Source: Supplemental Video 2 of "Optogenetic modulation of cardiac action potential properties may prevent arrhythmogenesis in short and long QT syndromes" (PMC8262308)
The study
The authors make heart muscle cells from human induced pluripotent stem cells (hiPSC-CMs), from healthy donors and from patients with long or short QT syndrome. They give them light-sensitive channels (ChR2, a cation channel, or ACR2, an anion channel that mainly conducts chloride) and test how light affects their electrical activity.

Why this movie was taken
It belongs to the experiments with long, continuous illumination. Dissociated hiPSC-CMs made to express ACR2 by lentivirus are electrically paced at 1 Hz and exposed to a prolonged period of blue light. The view is a single panel of transmitted-light-type images, with no fluorescent marker described. Contraction is the visible readout of activity; a brighter image marks when the blue light is on. The light in the related experiments was 470 nm at 1.3 mW/mm2. The donor line, frame interval and scale are not given, and no clock or label is printed; identification rests on the file caption.

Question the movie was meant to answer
How do electrically paced ACR2-expressing cardiomyocytes behave before, during and after prolonged blue-light illumination?

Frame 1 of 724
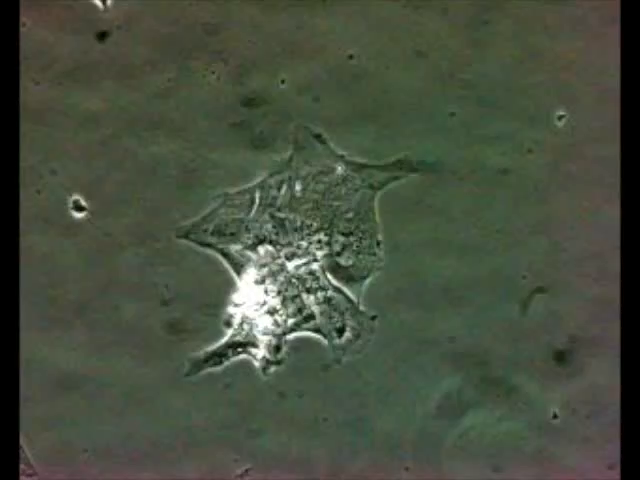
An isolated island of hiPSC-derived cardiomyocytes, apparently a few cells in contact, sits on the dish with no neighbouring tissue to drive it. The cells hold on at tapered corners, and the concave edges between these corners suggest the island is under tension, pulling against its anchors. Its upper part is spread thin and granular, while the bright lower-left part is probably thicker or more rounded.

Normally each 1 Hz pulse should depolarise the membrane, opening sodium and then L-type calcium channels. Calcium entry triggers release from the sarcoplasmic reticulum, myofilaments shorten, and potassium currents and calcium reuptake restore rest. Each twitch therefore reports, indirectly, a successful action potential.

ACR2 adds a light-gated chloride conductance that pulls the voltage toward the chloride reversal potential. In cardiomyocytes this usually lies positive to rest, so opening ACR2 could depolarise a resting cell yet speed repolarisation from the plateau. The experiment asks what sustained opening does to paced beating, and whether any effect reverses.

The dim field suggests the blue light is still off, so ACR2 should be closed. The island looks intact and well attached, but one still cannot show whether it is contracting or relaxed, or following the pacing.

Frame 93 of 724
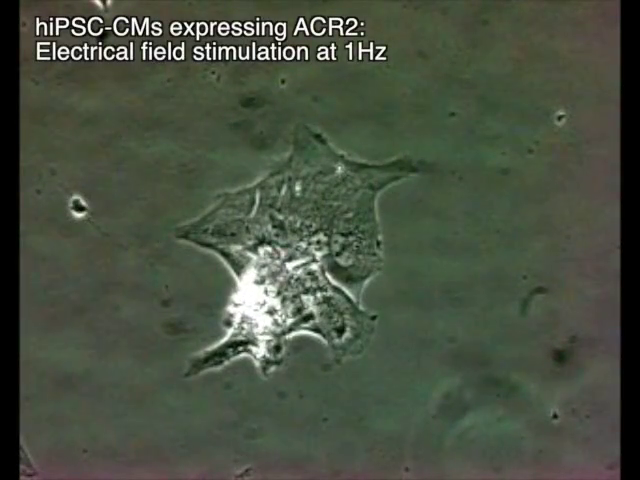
The island is beating steadily with ACR2 presumably closed: the field is still dim, the on-screen label now confirms electrical field stimulation at 1 Hz, and the cells have contracted four times since the start, once every 24 frames. The strict rhythm and the label make one contraction per pulse likely, so 24 frames should be about one second. A field pulse makes the cathode-facing membrane more positive inside; if that side reaches threshold, an action potential can spread through the cell, and to its neighbours if gap junctions couple them, so this isolated island needs no pacemaker tissue.

In each twitch the granular cytoplasm on both sides of the bright seam is drawn inward toward it, peaking 6 to 8 frames after the start (about 0.3 s) and mostly relaxed by 14 to 16 frames. That fits a calcium transient engaging the myofilaments and then being cleared. The tapered tips hardly move, so adhesions hold the edge while the interior shortens against them. This view catches the island near the peak of its fourth twitch, so its slightly rearranged interior is contraction.

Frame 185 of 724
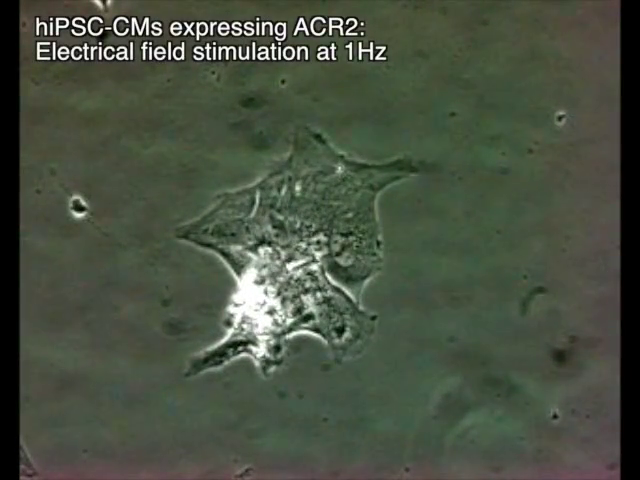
The island keeps following its 1 Hz rhythm in the dark: it relaxes from the previous twitch and then contracts four more times, still exactly 24 frames apart, and this view falls at the peak of the last of these. With ACR2 presumably closed, the cells' own currents set the membrane voltage, and every pacing cycle yields one contraction.

Each twitch reaches nearly the same strength and is followed by a clear relaxation, probably as SERCA returns calcium to the sarcoplasmic reticulum and the sodium–calcium exchanger removes the share that entered from outside. There is no growing contracture, although the resting position between beats creeps inward by a few percent of a twitch. That may be slightly incomplete relaxation at this rate, but the creep is small enough that imaging drift could also explain it. This regular, full-sized beating is the reference for judging the response to light.

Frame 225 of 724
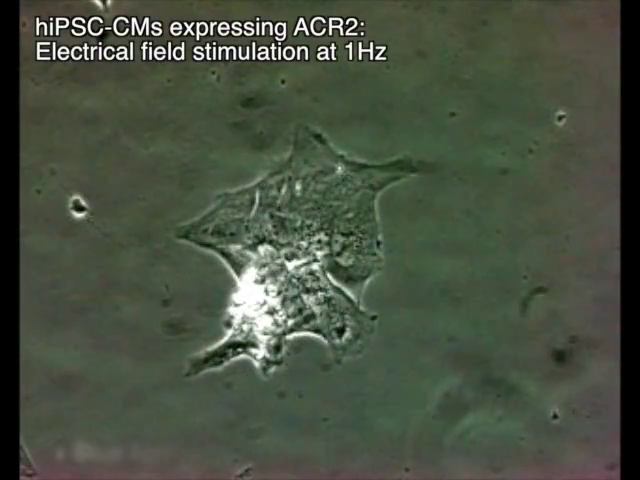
The island has just completed its ninth regular twitch and is almost fully relaxed again. It relaxes from the contraction seen in the last view, holds nearly still, contracts once more on the same 24-frame rhythm, and then lengthens back. The granules now lie where they lie between beats, so the change in the lobe's dark centre and bright thick region is relaxation, not shortening. The tapered tips barely move, and debris on the dish stays equally sharp, which excludes a focus shift.

The cycle is strongly asymmetric: shortening takes about a quarter to a third of a second and relaxation somewhat longer, leaving a quiet diastolic interval before the next pulse. That fits fast calcium release engaging the myofilaments, followed by slower calcium removal and cross-bridge detachment. Nine evenly spaced beats make spontaneous activity unlikely and pacing capture the best reading. The next beat is due within a few frames of this view.

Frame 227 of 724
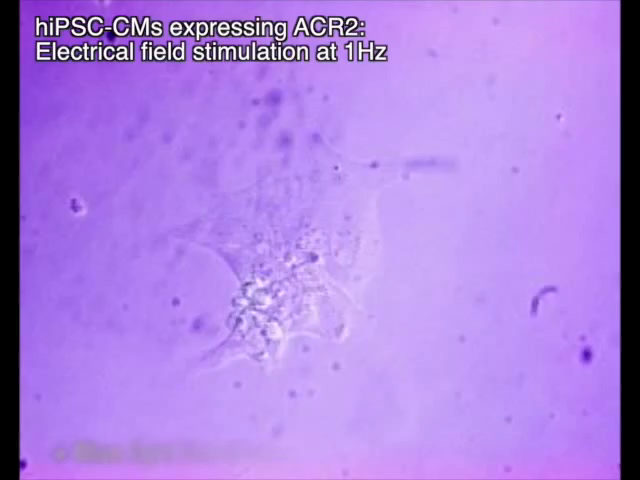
The blue light has just come on, so ACR2 in the island's membranes should now be opening: the field brightens abruptly and a new caption is fading in. In other preparations this channel opens within milliseconds, so membrane voltage has probably already been pulled toward the chloride reversal potential, well before any change in shape could show it. The light arrives while the island is relaxed, just before its next scheduled beat. If a pacing pulse has just fired, the chloride current could cut its action potential short, as seen in rat cardiomyocytes when light falls during the upstroke [PMC5024162]. In a cell still at rest it could instead depolarise the membrane, and holding it there could inactivate sodium channels and shunt the pacing current, so later pulses might fail.

The island remains attached, with its concave edges and remaining visible corners in place, so light onset has caused no gross collapse. The illumination washes out the phase contrast, making the thin upper part faint and the thick lobe look beaded; neither should be read as contraction or relaxation. Whether pacing still captures is undetermined.

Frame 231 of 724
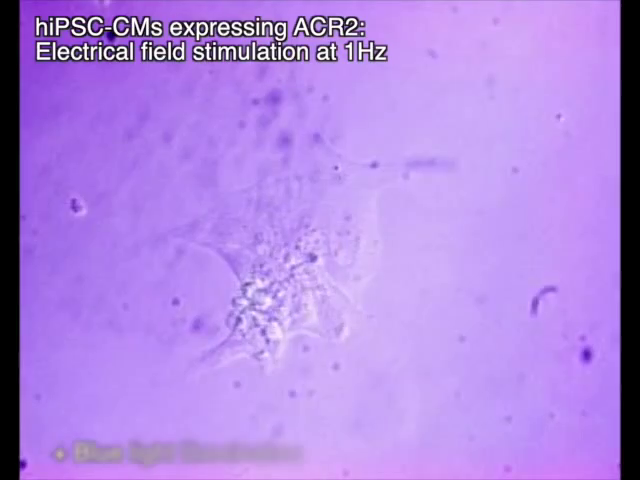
The island gives one more contraction just as the light takes hold, but a weak one: within four frames of light onset its granules on both sides of the seam move inward in the same pattern as the paced twitches, reaching about half their size. The now legible blue-light caption confirms illumination, and the tapered corners stay in place. The beaded lobe looks finer because it is shortening, and the directed inward motion is not explained by the image adjusting to the light.

The contraction comes when the next paced beat was due, so the simplest reading is a captured beat whose action potential was cut short by chloride current, leaving less time for L-type calcium entry. Alternatively, the light itself may have triggered it: opening ACR2 in a resting cell can depolarise it enough to open some calcium channels. Paced rabbit cardiomyocytes carrying a related anion channel also give a short, low-amplitude contraction when sustained light begins [PMC6304430]. Timing cannot separate the two here, because light and scheduled beat almost coincide. Either way, this beat shows that the contractile machinery still works under light.

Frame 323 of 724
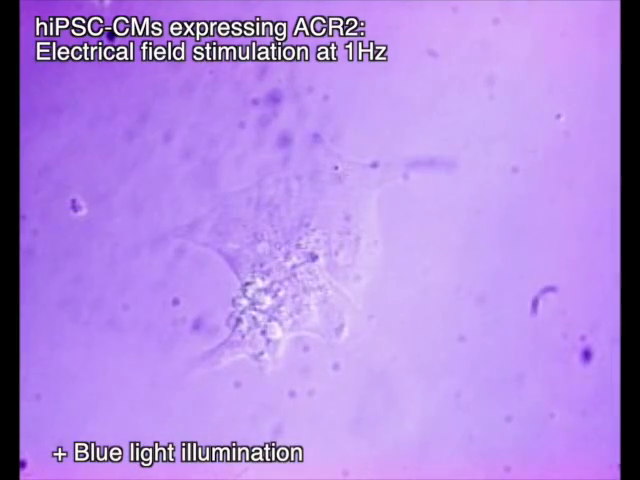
The island relaxes from its weak contraction at light onset and then stops beating, although pacing is still labelled at 1 Hz. The inward-drawn granules ease back over about ten frames, with a slower tail lasting another second or so, and then stay still. On the earlier rhythm about three more beats were due, and none appears, even at a few percent of a normal twitch. The tapered corners and concave edges hold.

Open ACR2 is probably clamping the membrane near the chloride reversal potential and shunting each field pulse, so no upstroke opens enough L-type channels to trigger calcium release. The direction of the clamp is not visible. In other human stem-cell-derived heart tissue, blue light on the related channel GtACR2 moved the membrane from about −50 to −24 mV and stopped contraction by depolarisation block [PMC10730631], which would inactivate sodium channels. The authors' caption instead attributes the silence to a hyperpolarised clamp. The continued relaxation shows that any depolarisation is not causing a large, sustained calcium load.

Because pulse delivery is not recorded, failed capture is inferred from the lost rhythm. Recovery after light-off would help separate reversible block from damage.

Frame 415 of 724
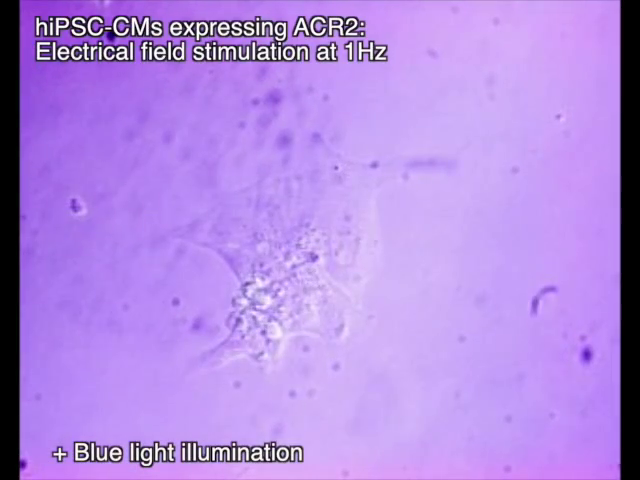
The island stays silent as the light continues, now missing about four further beats on its earlier rhythm. The granules of the thick lobe and of the part near the seam keep the same arrangement throughout, and the anchors and concave edges do not move; nothing even a few percent of a paced twitch appears.

What this adds is duration. Channelrhodopsins generally pass less current under continuous light than at its onset, as some channels desensitise. If ACR2 is what silences these cells, its remaining steady current is still enough to hold off every pulse. Sustained chloride movement could also slowly shift the chloride reversal potential or draw in water, but the island shows no visible swelling, rounding or blebbing. Nor does it shorten progressively; if anything the interior continues to lengthen very slightly, which argues against calcium overload.

The mechanical arrest is clear, but lack of movement cannot distinguish fully blocked action potentials from small ones that admit too little calcium to produce a visible contraction.

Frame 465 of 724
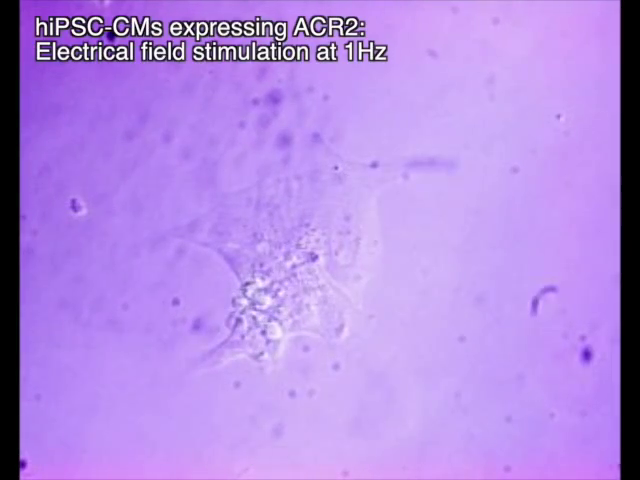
The island remains mechanically silent to the end of the illumination, missing about two more beats, and its ACR2 channels are probably still open: the caption has faded, but the field is as bright as before, so the blue light appears to be still on. This is therefore not yet the recovery test. The granules keep the same arrangement throughout, and the anchors and concave edges hold. The interior has settled slightly beyond the position it held soon after the onset twitch died away, by roughly a tenth of a twitch, as if residual tension were draining away without beats, although slow image drift could contribute.

The quiet also bears on automaticity. hiPSC-derived cardiomyocytes often beat spontaneously because they have little inward-rectifier potassium current to hold them at rest, and inward currents can carry them to threshold. A sustained chloride conductance would oppose that drift as well as the paced upstroke. No escape beat interrupts the silence, which fits this, though the island's intrinsic rhythm is unknown and it might not have beaten on its own anyway.

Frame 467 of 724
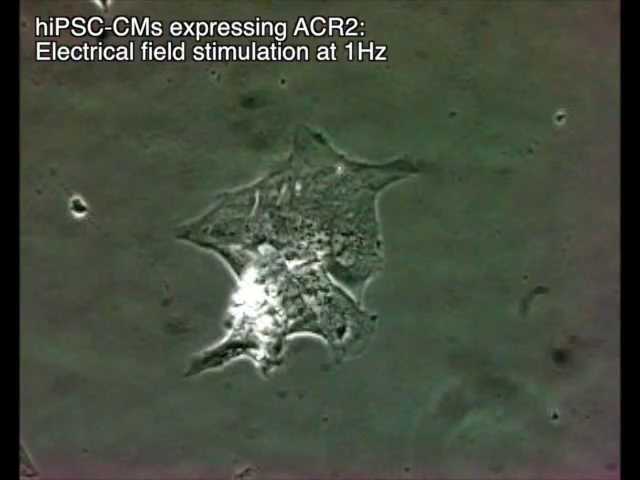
The blue light has just gone off, so the island's ACR2 channels should be closing and the recovery test begins: the field drops abruptly back to its dim state while the label still gives 1 Hz stimulation. In rat cardiomyocytes GtACR2 current decays with a time constant near 50 ms [PMC5024162], so the chloride conductance should be gone well within a second. If it was holding the membrane depolarised, potassium currents should now repolarise it, letting sodium channels recover from inactivation so that a later pulse can capture. Weak inward rectification in these immature cells could slow that return.

The island has come through illumination structurally intact and relaxed, with tapered anchors, concave edges and a spread, granular upper part, and no blebbing or rounding. That argues against gross injury or contracture as the cause of the silence. The change of contrast hides any very small movement across this step, and resumed beating is not yet shown.

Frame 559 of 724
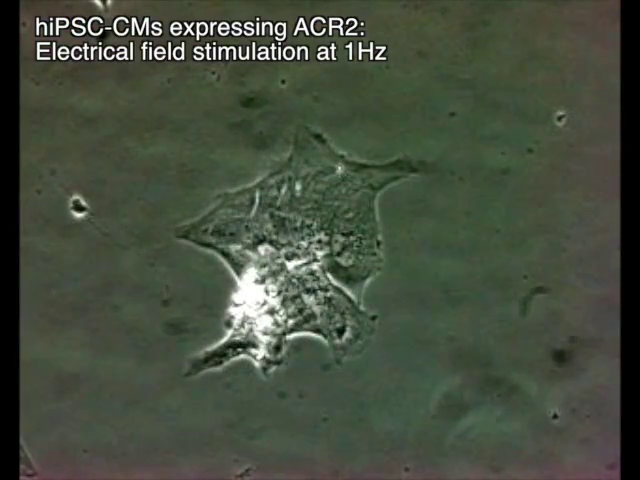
The island recovers its paced beating within about one second of light-off. It lies fully relaxed and still for some 23 frames, roughly one pacing period, and then contracts, with two more twitches following at 24-frame intervals before this view. The first reaches about nine-tenths of the pre-light peak, with the same inward movement toward the seam and similar timing, so excitation, calcium release and the myofilaments work again almost at once. This view falls in the relaxed pause just before the next beat.

The prompt return makes a reversible, light-dependent block the best explanation for the silence. ACR2 closes, the membrane returns to its own resting potential, sodium channels recover within tens of milliseconds, and the first pulse afterwards probably captures. The wait argues against an immediate rebound beat triggered by light-off, which the same kind of channel can produce in stem-cell-derived heart tissue when a light pulse ends [PMC10730631].

The first twitch starts from a slightly more extended position than the later ones, as if the silent period had drained some residual tension. The anchors and outline are unchanged, with no sign of contracture or injury.

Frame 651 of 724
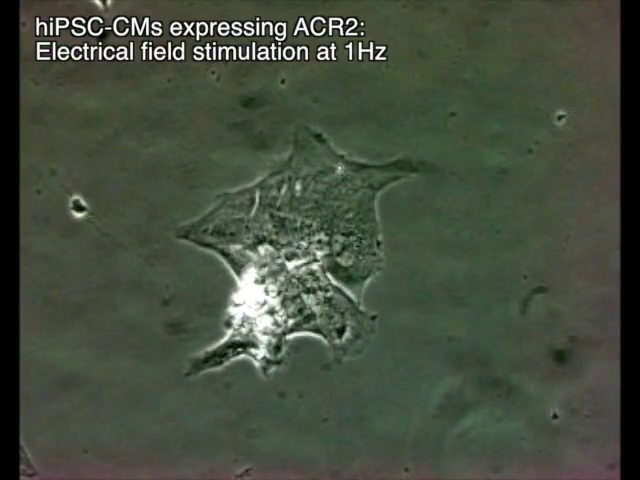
The island beats regularly in the dark, with four more twitches at 24-frame intervals under the same 1 Hz label, and this view falls late in the relaxation of the fourth. No beat is dropped and none comes early, so capture appears to be one to one, as before the light.

Twitch peaks stay near nine-tenths of the pre-light level and begin to edge upward, while the resting position creeps inward by a few percent as it did during the first paced run. Probably a little calcium or tension accumulates with each closely spaced beat until entry and removal balance. The even rhythm and unchanged relaxation also argue against a lasting chloride or calcium imbalance. The outline shows no swelling, blebbing or progressive shortening, so the cells show no sign of a delayed ionic or light injury.

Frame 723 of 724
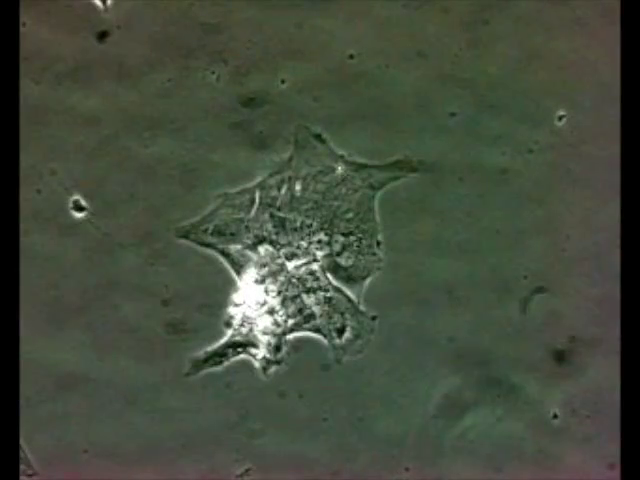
The island ends the movie still beating at its paced rhythm: three more twitches follow at 24-frame intervals, making ten since light-off, and the last view falls late in the relaxation of the final one. The 1 Hz label fades out near the end, but the contractions keep time after it has gone. The later twitches again reach the strength seen before the light.

The cells have therefore gone through paced beating, arrest under light and full mechanical recovery, while keeping their adhesions, outline and relaxed shape. Prolonged ACR2 opening stopped contraction without visible contracture or lasting injury. Once the channels close, the membrane's own currents evidently restore excitability, since every pacing cycle again yields a twitch.

The movie establishes the loss and return of contraction. It does not show the voltage, so whether the membrane was held depolarised or hyperpolarised during the light remains open, and without cells lacking ACR2 the film alone cannot exclude another effect of light. Voltage recording during illumination would settle the first point.

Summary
In a paced cardiomyocyte, each field pulse should trigger an action potential, calcium entry and release, and a twitch. Light-opened ACR2 should pull the voltage toward the chloride reversal potential and shunt the pacing current.

In the dark (frames 1–225) the island contracted nine times, once every 24 frames, drawing its granular interior toward the bright seam while the tapered tips held. At the labelled 1 Hz pacing, 24 frames are about one second. The light came on near frame 227. One weak contraction of about half size peaked near frame 231 and relaxed, and the island then stayed still until light-off near frame 467. After about one more second it resumed with a twitch near frame 491 and contracted ten times by frame 723, again 24 frames apart and close to its earlier strength. It stayed attached, without visible blebbing, rounding or contracture. No voltage or calcium was measured, so the electrical steps are inferred.

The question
The movie answers it clearly for contraction. Before light, the island beat regularly, consistent with one-to-one capture. During light, after a single reduced beat at onset, contraction stopped for about nine expected beats, with no movement above a few percent of a normal twitch. After light, regular beating returned within about one second and persisted. The effect is therefore an almost immediate and reversible mechanical arrest.

The mechanism is less certain. A clamp near the chloride reversal potential fits, but its direction is not visible. In stem-cell-derived heart tissue carrying GtACR2, blue light depolarised cells from about −50 to −24 mV and stopped contraction [PMC10730631], and sustained activation of the related GtACR1 arrested rabbit cardiomyocytes in a depolarised state [PMC6304430]. The authors' caption describes a hyperpolarised clamp. The outcome may depend on intracellular chloride and on how negative the cells rest. The film alone also lacks cells without ACR2. Its lit duration is about ten seconds only if the clip is continuous; the beats after light are shifted by about a sixth of a cycle from the earlier rhythm, so an edit or a pacing change cannot be excluded.

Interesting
First, the weak contraction at light onset came when a paced beat was due. It may be a captured beat cut short by chloride current, or a contraction triggered by light-induced depolarisation. I am confident of the movement but not of its cause. Switching on the light at varied times in the pacing cycle, with voltage recording, would separate them: a light-triggered contraction would follow the light, not the pulse.

Second, the interior moved strongly in every twitch while the tips stayed within the measurement noise. Strong adhesions may make contraction nearly isometric at the edge, or myofibrils may be concentrated centrally. The pattern repeated in 19 full beats, so confidence in it is high, but low in the reason. Traction-force microscopy with sarcomere labelling would test it.

Third, the thin upper part and the thick lobe, separated by a bright seam, shortened together to within a few frames. If the seam is a cell border, the neighbours may be coupled by gap junctions, or the field may excite each one directly. Confidence is low, because a fold would look similar. Membrane and connexin-43 staining, then pacing or illuminating one side only, would test it.

Fourth, the resting position crept inward slightly during paced beating and was more extended again after the silent period. Residual calcium or tension may build up with each beat and drain during arrest. Confidence is low to moderate, since the change is only about a tenth of a twitch. Diastolic calcium imaging would test it.

